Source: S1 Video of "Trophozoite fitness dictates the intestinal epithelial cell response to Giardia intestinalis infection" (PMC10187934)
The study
The authors grow human jejunal stem-cell-derived enteroids as flat epithelial monolayers on transwell inserts, add trophozoites (the disease-causing stage of this non-invasive parasite) to the apical side, and study the early epithelial response.

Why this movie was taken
It is part of the basic description of the monolayer infection model. Trophozoites of isolate WB-C6 constitutively express mNeonGreen, shown in greyscale, so bright signal reports parasites; no label is described for the epithelial cells. Parasites were preconditioned in DMEM with serum. During infection, the apical medium is DMEM/F-12 and the basal medium is ENR, the enterocyte differentiation medium. Single panel, imaged live on an inverted fluorescence microscope at 37°C. A title card comes first. The printed clock is described as time post infection in hours:minutes:seconds and ends at 21:18:07; the caption also calls the movie real-time, so the clock's units are uncertain. Scale bar 100 µm.

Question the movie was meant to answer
How do the trophozoites behave and distribute on the epithelial monolayer over time after they are added?

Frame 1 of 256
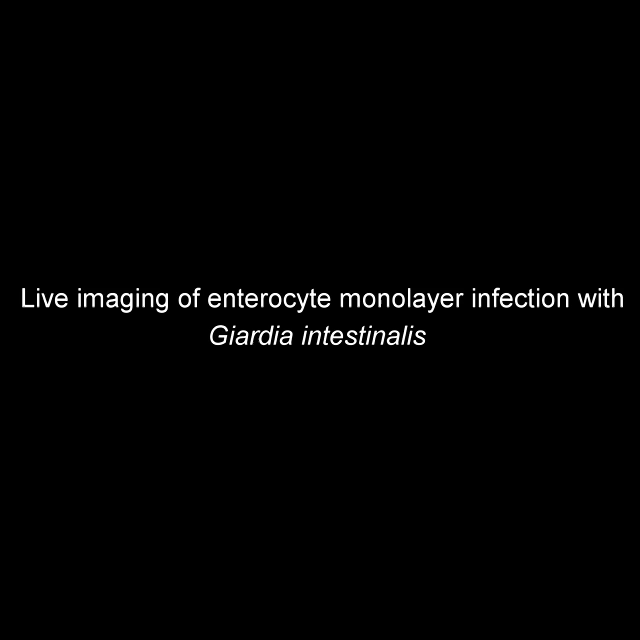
The system pairs a human small-intestinal epithelium with a parasite that lives on its surface without invading it. Jejunal stem cells, grown as a flat sheet on a transwell and pushed toward the enterocyte fate by ENR medium from below, normally form a polarised layer: tight junctions seal neighbouring cells, and the apical membrane carries a microvillus brush border. *Giardia* trophozoites, roughly 12–15 µm long, are added to that apical side. Other work shows that they swim with four pairs of flagella and attach with a ventral disc, a microtubule-based cup thought to grip by suction. Flagellar beating helps to position the disc but is not needed to keep hold [PMC3150270], and flagella go on beating in cells paused on enteroid epithelium [PMC8805028]. In the gut, attachment resists flow and keeps the parasite near nutrients; it is reversible, so cells can detach, swim and settle again.

The experiment probes how this balance plays out over the monolayer: whether trophozoites settle, spread evenly or gather, move on, multiply or decline. Constitutive mNeonGreen reports the parasites alone, so the epithelium will be known mostly by inference, and fluorescence cannot by itself prove disc attachment.

The opening frame is only a title card naming enterocyte monolayer infection with *Giardia intestinalis*. It shows no cells, so the starting density, attachment and motility of the parasites remain unknown.

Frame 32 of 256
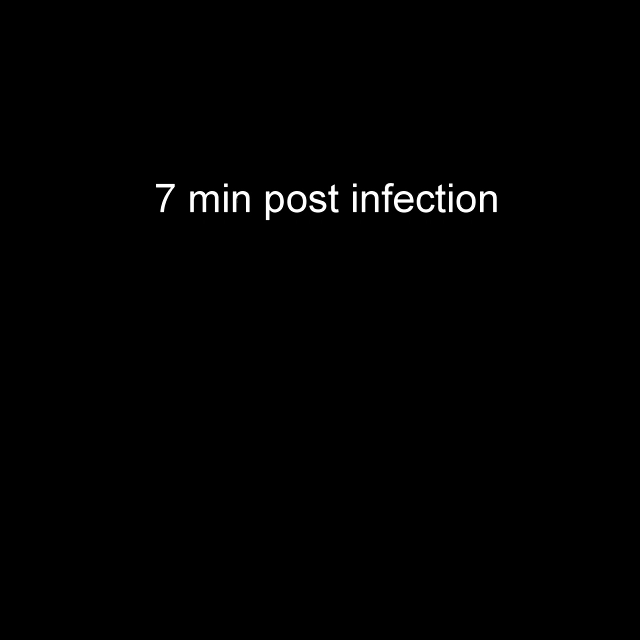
The parasites are about to be seen at the start of their encounter with the epithelium: this card gives 7 min post infection but shows no cells, so it records no behaviour yet. Seven minutes is long enough for trophozoites to swim or sink through the apical medium and make first contacts. On glass, a trophozoite that meets the surface seals its disc within about a second to several seconds [PMC3150270], so a mixture of swimming and settled cells would be expected. It is too short for growth to matter, because trophozoites in culture typically need several hours to double. Numbers in the first images should therefore reflect the inoculum and how it settled.

The card also suggests that the movie is built from clips at stated times, which could reconcile "real-time" filming with a clock running to about 21 h, though that is still a guess. If so, movement within a clip would report swimming, and differences between clips would report settling, redistribution or growth.

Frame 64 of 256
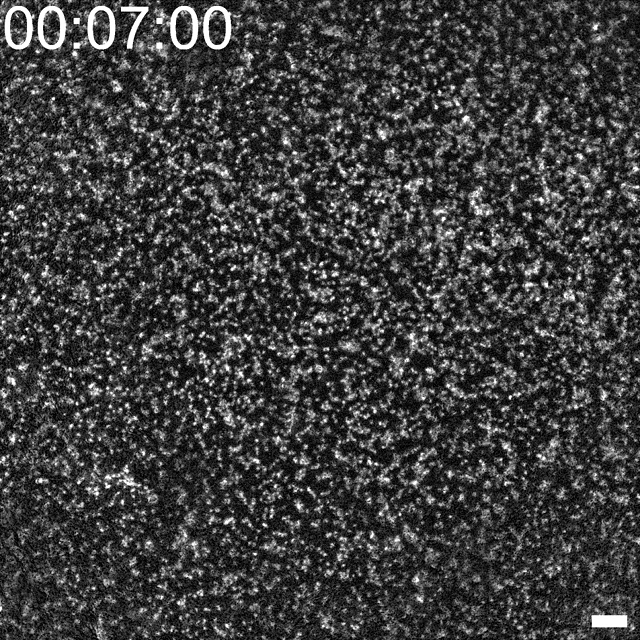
The trophozoites have already reached the epithelium in large numbers, forming a crowded but patchy population across roughly 1.8 mm of monolayer. In this first view of the parasites, thousands of mNeonGreen-bright spots, many about the 12-15 µm size of a single trophozoite, lie everywhere, with small clusters and narrow parasite-poor gaps but no large bare area. At 7 min, this near-even cover most simply reflects how the inoculum was dispersed and sank or swam down. It gives no sign yet that the parasites favour particular enterocytes.

Sharp spots lie among hazier ones, so parasites probably occupy several depths, some near the apical surface and others still in the medium above; swimming during the exposure could also blur them. One still image cannot separate disc-attached from free cells. The dimmer margins may reflect uneven focus or illumination rather than fewer parasites.

The clock reads 00:07:00, matching the card and supporting hours:minutes:seconds.

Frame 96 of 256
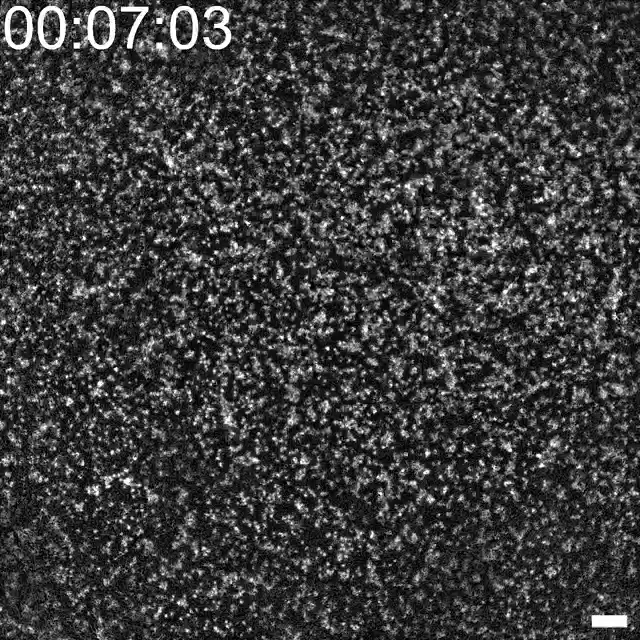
The trophozoite population splits into a settled part and a moving part while its overall cover stays constant. Over three seconds, roughly 60% of the resolvable mNeonGreen spots still have a spot in the same place, more than chance overlap would give, while the rest of the fine pattern rearranges between them. The crowd neither thins nor shifts in one direction. Many parasites are therefore already held at or near the epithelial surface by 7 min, singly as well as in groups such as the elongated cluster in the lower left part of the monolayer. Disc attachment is the likeliest hold, since it forms within seconds on glass, but clumped, caught or immobile cells would look the same.

The changing remainder fits individuals swimming on separate paths, driven by their flagella. In other work on enteroid epithelium, trophozoites swim at about 30–40 µm/s and pause repeatedly [PMC8805028], so a free cell could pass several neighbours in this time. Hazier spots could be swimmers at other depths and do not show loss of parasites.

The clock advances in seconds, supporting a real-time clip that reports motility rather than growth.

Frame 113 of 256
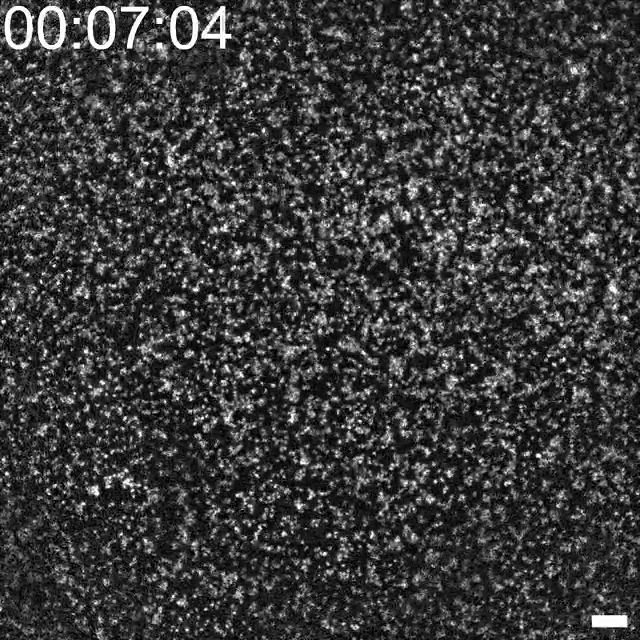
The trophozoites are still mixing locally around a largely fixed background, with no net gathering or dispersal: over the next 1.7 seconds or so about three in five resolvable spots stay in place, the others are reshuffled, and overall density stays the same. The clearest swimmers trace short, curved or straight paths at about 20–40 µm/s, typically near 30 µm/s, the range known for this parasite over enteroid epithelium [PMC8805028]. At that speed a free cell covers only about 50 µm, or four body lengths, in this interval, enough to change neighbours but not to redistribute the population. Slow or crowded swimmers are under-counted.

Some bright groupings, such as the elongated one near the right edge of the monolayer, change shape or partly break up. They probably include swimmers overlapping by chance. By contrast, the cluster in the lower left part of the monolayer largely keeps its place and outline, as do many single parasites, so the stationary share is a majority of what can be resolved rather than a few clumps. Whether the epithelium beneath it differs is unknown.

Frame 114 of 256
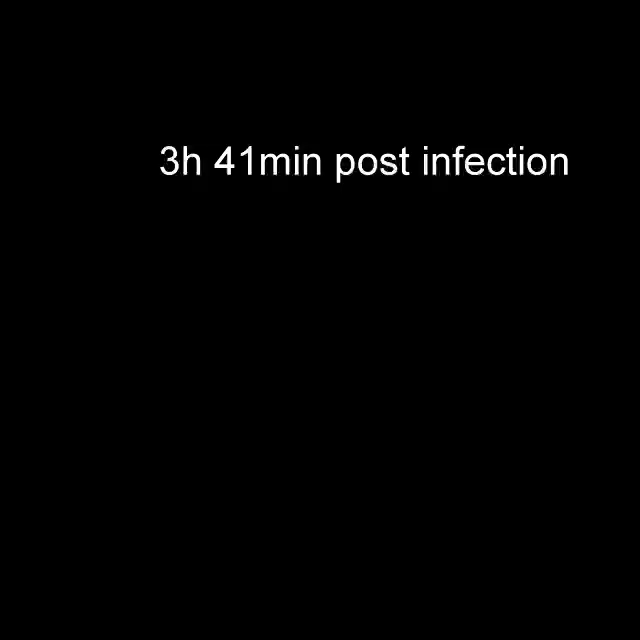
The infection now jumps forward about three and a half hours, and what the parasites and epithelium did in between goes unseen: the 3 h 41 min card replaces the crowded mixture of settled and swimming trophozoites at 7 min and shows no cells. It confirms that the movie joins short clips from separate times.

The gap is long enough for many cycles of swimming, attachment and release, so parasites could redistribute over the enterocytes. Growth probably contributes little, since doubling usually takes longer than this even in rich culture medium, and DMEM/F-12 is not a standard growth medium for *Giardia*. In other work, epithelial cells in contact with *Giardia* change gene expression within hours [PMC6055019], and the parasites consume arginine from the shared medium [PMC3446895], but this movie reports neither.

If more parasites have settled, a larger share of mNeonGreen spots should now hold its place. Stillness alone, however, would not separate attached cells from sick or dead ones.

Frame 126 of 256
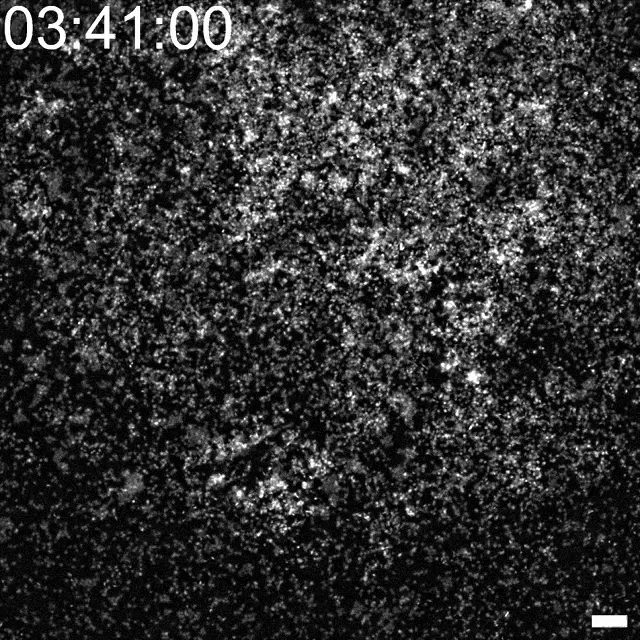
The parasites still cover the epithelium at 3 h 41 min, but in a patchier layer than at 7 min. mNeonGreen-bright trophozoites crowd the upper-central and right part of the monolayer, where many gather in patches tens of micrometres to about 100 µm across and overlap too closely to separate. Toward the lower edge the signal falls about threefold, yet resolvable spots become only some 20% fewer. The gradient therefore reflects brighter, more heavily overlapping parasites above as much as fewer parasites below; uneven illumination may add to it, and the clip may show a different field.

Repeated attachment and release could produce such patches if parasites stay longer at some sites. Uneven settling, medium currents or parasites sticking together could do the same, so preference for particular enterocytes is only a guess. In infected mice *Giardia* also colonises patchily, in dense foci, though on the much larger scale of gut segments [PMC5480036]. Growth is not needed to explain the patches here.

Hazy patches among sharp spots suggest parasites at different heights, perhaps on raised epithelium or still in the medium. A straight parasite-poor streak beside a brighter band, low in the monolayer, could mark a fold or crease. This single image cannot yet tell whether swimming has declined.

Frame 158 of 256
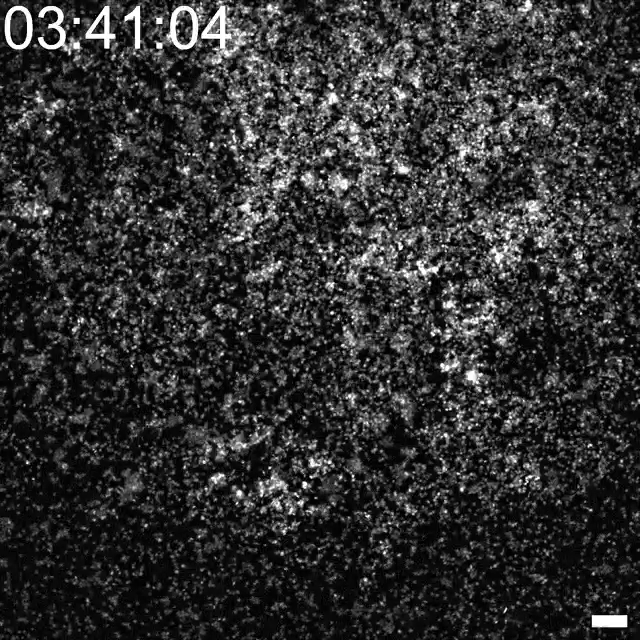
At 3 h 41 min the parasite population forms stable patches whose individual members keep shifting. Over about five seconds the larger mNeonGreen patches keep their place and outline, far better than the broad pattern did at 7 min. These include compact clusters in the crowded region and an irregular ring roughly 100-150 µm across around a parasite-poor centre. Yet only about two in five resolvable spots are still in the same place after four and a half seconds, inside dense and sparse areas alike. Over three seconds the persistent share is no higher than at 7 min. The gathering into fixed patches is clear, but a larger settled fraction of single trophozoites is not.

Patches can stay fixed while parasites come and go, or while loosely held cells turn and shift within them. Both fit the pause-and-swim search seen on enteroid epithelium in other work [PMC8805028]. Crowding also makes neighbours merge and part, which exaggerates the turnover.

The ring could be parasites around a raised or damaged patch of epithelium, but the unlabelled enterocytes cannot confirm this. The straight parasite-poor streak low in the monolayer remains, with only a few parasites appearing in it, so a fold or crease is still possible.

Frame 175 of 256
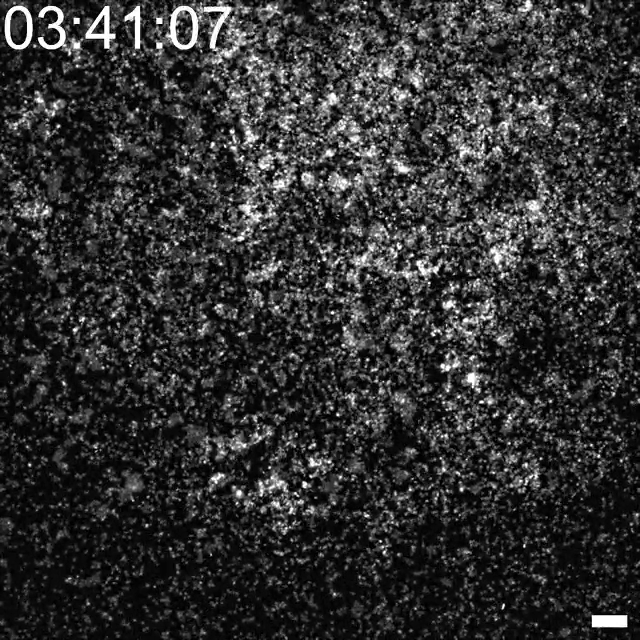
The parasite layer keeps its patchy organisation for nearly three more seconds while individual trophozoites go on moving within and around it. The compact mNeonGreen clusters, the ring around its parasite-poor centre, the straight parasite-poor streak and the dim lower margin all stay in place. A little over half of the resolvable spots also stay, while the rest rearrange. The clearest swimmers travel at about 10–30 µm/s, typically near 18 µm/s. That is slower than the clearest ones at 7 min, perhaps because they move close to the crowded surface, although fast cells are harder to follow here.

The persistence is informative. Even at these speeds, a freely moving trophozoite would cross about half of a 100 µm patch in this time, so a chance crowd of swimmers should loosen. The patches are therefore probably anchored by parasites that are disc-attached or stuck together, with others passing over or exchanging with them. Steady exchange alone could also preserve an outline, and individuals cannot be followed well enough to exclude it.

Nothing here indicates growth, loss of parasites or a visible epithelial response.

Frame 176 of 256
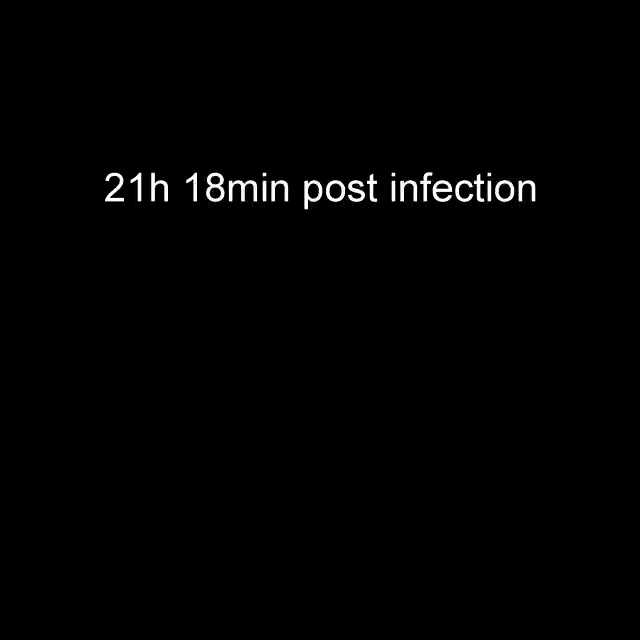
The infection now jumps about 17.5 hours, and whatever the parasites and enterocytes did meanwhile goes unseen: the 21 h 18 min card shows no cells. It does settle that the clock's final reading is in hours, so the movie compares three short real-time clips.

Unlike the earlier gap, this one is long enough for growth or decline to matter. Trophozoites could divide once or more if the apical medium supports them. In other work, however, *Giardia* grows best in rich, cysteine-reduced, low-oxygen medium, so DMEM/F-12 may limit division, or even survival, although the epithelium may help by consuming oxygen and supplying nutrients.

More mNeonGreen-bright cells in the next clip would fit multiplication or further settling; fewer would fit death, detachment or reporter loss. Continued motion would show that parasites remain viable. Epithelial damage could also alter where they gather, but without an epithelial label it would be hard to recognise.

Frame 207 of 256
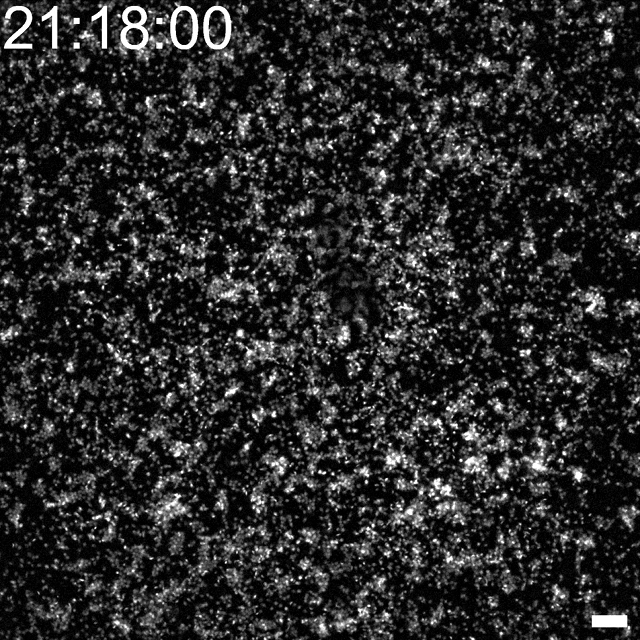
The trophozoites still form a dense population over the epithelium at 21 h 18 min, so the infection has neither cleared nor collapsed during the unseen interval. mNeonGreen-bright parasites extend across the whole field as many small clusters, tens of micrometres to about 100 µm across, separated by narrow sparse gaps. About 4,900 spots can be resolved, close to the 4,600 at 7 min and 5,200 at 3 h 41 min. No large growth or loss is evident, but merged cells in clusters go uncounted, the field may differ, and division and loss could balance. The strong brightness gradient of 3 h 41 min is absent, which could mean that parasites spread or simply that this is a different field.

Near the centre, an irregular zone roughly 150 by 300 µm holds only dim, blurred, partly ring-like signal. Parasites there may sit out of focus on raised or folded epithelium, or be few or shaded by debris; epithelial damage is possible but unproven. Reporter retention suggests many intact cells, but one still image cannot show whether they swim or hold on by their discs.

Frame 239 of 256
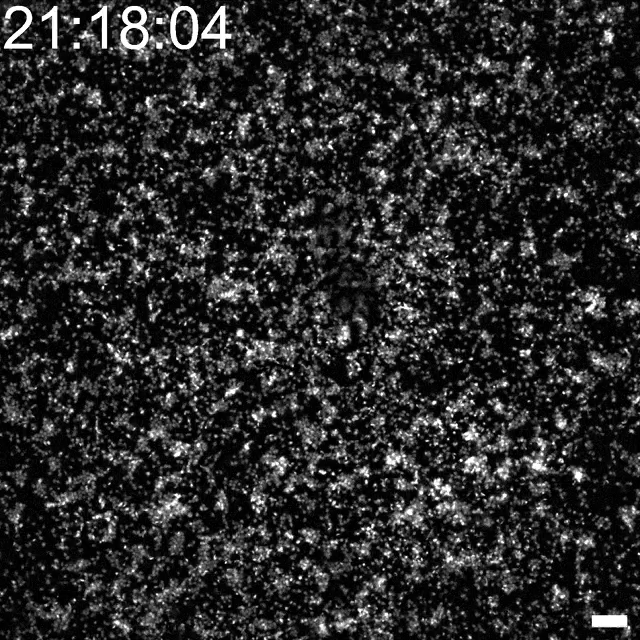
The trophozoite layer at 21 h 18 min is now largely stationary, with a clearly living, moving minority. Over four and a half seconds about 82% of resolvable mNeonGreen spots keep their place, compared with about 42% at 3 h 41 min, and the share is highest inside the clusters. Many single parasites hold still too. At 7 min about 60% held for three seconds, so the balance has moved further toward settling.

Disc attachment is the likeliest anchor, since it would hold cells individually as well as in clumps. Immobile, dying or stuck-together parasites would look the same, and flagellar beating is not resolved here.

Between the clusters, dozens of trophozoites turn almost on the spot or swim small loops about 15–30 µm across at roughly 10–20 µm/s, and some travel tens of micrometres. Circular swimming with brief stops is how trophozoites search enteroid epithelium for holding sites in other work [PMC8805028], so these cells are probably skimming the surface rather than drifting. Most tracked loops turn the same way, which suggests that the swimmers keep the same face toward the surface, although that earlier study found no net turning direction.

The dim central zone does not change, which fits a fixed feature such as raised epithelium or overlying debris, but does not demonstrate epithelial damage.

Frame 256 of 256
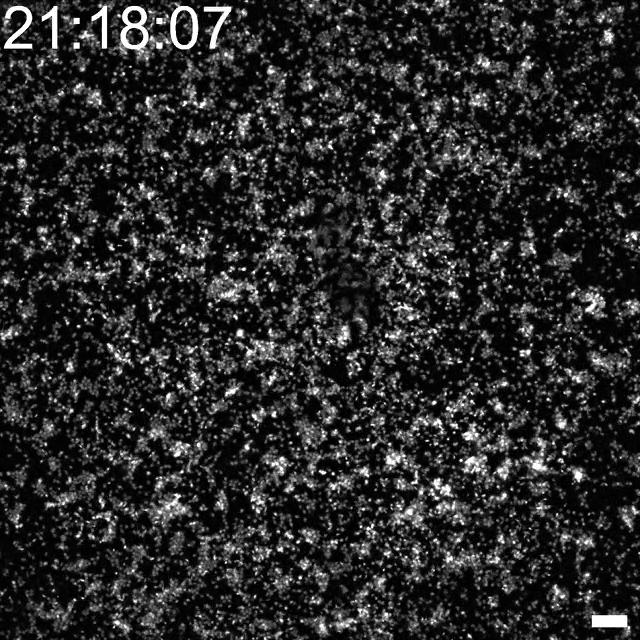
The trophozoite layer stays settled to the end of the movie: over nearly three more seconds about 85% of resolvable mNeonGreen spots keep their places, as do the clusters and the narrow sparse gaps. Most parasites here are held, probably by their ventral discs on the apical surface. A minority goes on turning and looping between the clusters, so at least these cells are alive and motile after 21 h. Dead or stuck-together cells are not excluded among the still ones. The dim central zone is as unchanged as the clusters around it, which supports a fixed feature and shows no swimming there.

Across the three clips, a near-even crowd that is already more than half stationary becomes fixed patches with shifting members, then a dense layer of small clusters in which most cells hold still. Sustained attachment would keep parasites close to the enterocytes and concentrate nutrient uptake and secreted products there, though the movie measures neither. It also cannot separate growth from settling, or show whether the unlabelled epithelium remains intact.

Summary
*Giardia* trophozoites swim with flagella and, as other work shows, grip the epithelial surface reversibly with a ventral disc, which lets them resist flow and feed without invading. Three short real-time clips sample this balance on human enterocyte monolayers. At 7 min, mNeonGreen-expressing parasites already cover the field almost evenly. About 60% of resolvable spots hold their place over three seconds, while the clearest swimmers move between them at about 30 µm/s. At 3 h 41 min, dense patches and an irregular ring around a parasite-poor centre stay put for about seven seconds, yet only about 42% of single spots hold for four and a half seconds. At 21 h 18 min, parasites form a dense, finely clustered layer in which about 82% hold over that time, and a minority turns or swims in small loops between clusters. Disc attachment is the likeliest hold, though clumped, immobile or dying cells would look similar. The hours between clips are unseen, fields may differ, and the enterocytes are unlabelled, so growth, loss and epithelial responses remain unknown.

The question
Partly answered. Trophozoites reach the monolayer within minutes and remain across it for at least 21 h. They change from a near-even crowd, already more than half stationary (frames 64-113), to fixed patches whose members still shift (126-175), to a dense, largely stationary layer of small clusters with looping swimmers (207-256). Motion within each clip supports this well; a single still does not. Settling of single cells is not a steady rise, since 3 h 41 min shows no larger share than 7 min. Resolvable spots number about 4,600, 5,200 and 4,900, which shows no large growth or loss but misses merged cells. The movie does not prove disc attachment, and one field per time cannot show whether distribution changed across the whole monolayer. Frames 1, 32, 114 and 176 are text cards, and only the last three give times.

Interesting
1. Most parasites are still at 21 h, but a minority turns and loops, mostly in the same direction (207-256). Circular searching with brief stops is known on enteroid epithelium [PMC8805028], although that study found no net turning direction. Continued motion shows that some cells are healthy; whether the still majority is attached or declining in DMEM/F-12 is not settled. Gentle washing, a viability dye and fast imaging of flagella would separate these.

2. Parasites gather in lasting patches at 3 h 41 min, including a ring roughly 100-150 µm across, while single cells within them keep shifting (126-175). They may prefer certain enterocytes or raised sites, stick to one another, or have settled unevenly. The patches are clear, but site preference is a guess. Labelled epithelium imaged in three dimensions, with fixed parasites or beads as controls, would test it.

3. A dim, blurred zone roughly 150 by 300 µm persists unchanged at 21 h 18 min (207-256). It could be raised or damaged epithelium, or overlying debris. Its presence is certain, its meaning very uncertain. Z-stacks with junction and cell-death markers, uninfected controls and the same field followed over time would help.

